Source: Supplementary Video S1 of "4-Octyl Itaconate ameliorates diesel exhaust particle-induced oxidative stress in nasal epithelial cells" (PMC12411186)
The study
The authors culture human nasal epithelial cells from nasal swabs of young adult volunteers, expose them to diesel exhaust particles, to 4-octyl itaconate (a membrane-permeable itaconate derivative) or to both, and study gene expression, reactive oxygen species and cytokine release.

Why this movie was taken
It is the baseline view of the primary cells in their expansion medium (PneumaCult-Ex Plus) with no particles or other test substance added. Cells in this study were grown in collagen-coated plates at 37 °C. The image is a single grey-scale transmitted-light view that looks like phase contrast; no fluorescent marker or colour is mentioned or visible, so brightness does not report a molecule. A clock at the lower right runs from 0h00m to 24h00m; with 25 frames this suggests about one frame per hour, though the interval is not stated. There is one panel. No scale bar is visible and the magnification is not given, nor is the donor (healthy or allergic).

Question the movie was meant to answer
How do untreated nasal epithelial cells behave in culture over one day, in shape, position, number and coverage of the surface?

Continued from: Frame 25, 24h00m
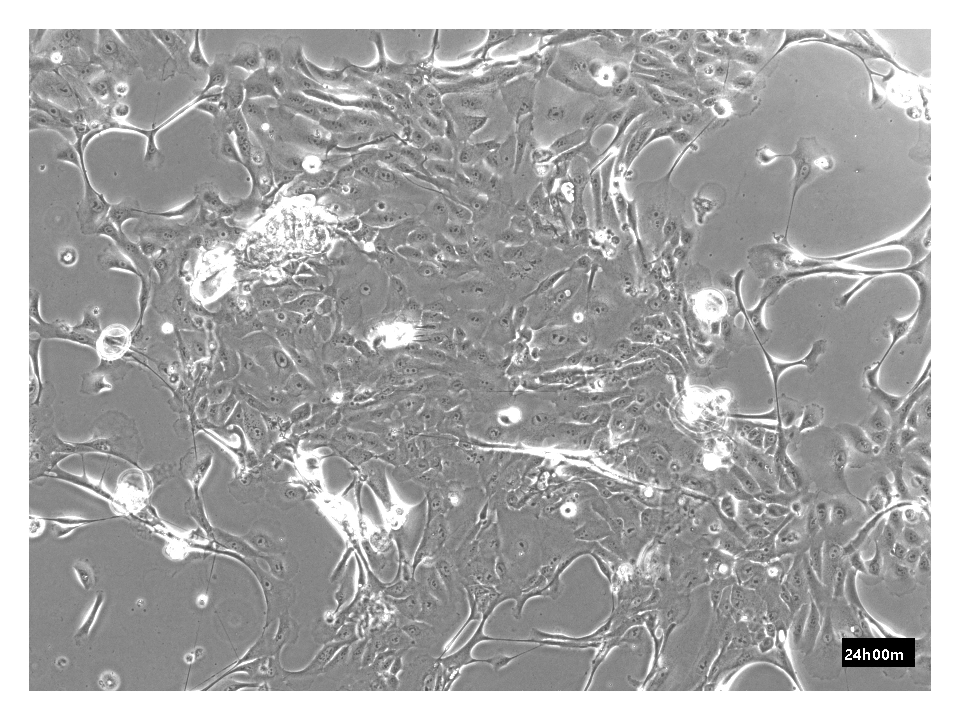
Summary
Untreated nasal epithelial cells behave as a cohesive but restless network, balancing lamellipodial spreading and cell-cell adhesion against contractile tension. At 0h they form islands joined by stretched chains across wide bare areas. Over the first 7–8h, chains thin to threads and break, while freed cells re-extend and find new neighbours. Small openings seal and stray cells rejoin sheets by 6h, but the covered area stays level, so this phase is mainly rearrangement. From about 8–10h coverage climbs steadily as spindle links thicken into multicellular bridges. Broad fronts then join groups by 13–16h, and the upper sheet and central strand merge by 19h. The last large central bay is covered by 24h, and the sheet meets the right-edge island. Sparse margins keep breaking and re-forming, and holes widen under the lower arch after 20h. Integrin grip, cadherin junctions and actomyosin pull probably set this balance, but none was labelled.

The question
The movie answers it partly. Shape and position are clear: cells shift between spindle and flattened forms, crawl, separate and rejoin, gathering into larger sheets (0h, 6h, 10h). Coverage grows by about half, from a little over two-fifths of the field to about two-thirds, without confluence. Number is only partly answered. Division does occur: doublets at 11h and 18h each become two flattened neighbours an hour later, a pair at 16h probably does the same, and those at 19h and 23h are candidates. This fits other work, in which cultured control nasal basal progenitors keep high Ki67 over four passages (PMC3980221). The rate is unknown, because hourly frames miss mitoses and cells can enter the field, so the shares of division, migration and spreading in the gain cannot be separated. Most cells stay attached, but death was not measured. One field cannot show variation between donors.

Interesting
1. Threads link separating cells, and some last for hours. Several formed as cells moved apart, so I am fairly sure many are tethers; whether they carry signals or merely resist separation is unknown. Membrane dye, actin and tubulin labels with faster imaging, followed by laser cutting, would test this.

2. Holes open and merge under the lower arch while the central bay closes. Smooth concave edges suggest contractile cables, and local tension may exceed adhesion there. I am moderately sure of the tension and unsure of the cables. Myosin staining, traction-force maps and a low-dose myosin inhibitor would test it.

3. The large central refractile mass stays within the growing sheet, and cells beside it stretch radially at 8h. It may be an attached cell aggregate acting as an anchor, or passive debris; my confidence is low. Nuclear and viability dyes would identify it, and removing it or cutting nearby cells would show whether it bears tension.

4. A hooked ribbon keeps its length while it is shifted about half the field's width between 10h and 20h. It is probably inert, such as folded cell remnants or swab material, and hauled by cells attached to it; I am fairly sure it is not a crawling cell. Nuclear, mucin and keratin stains would identify it, and blocking myosin should stop its travel.

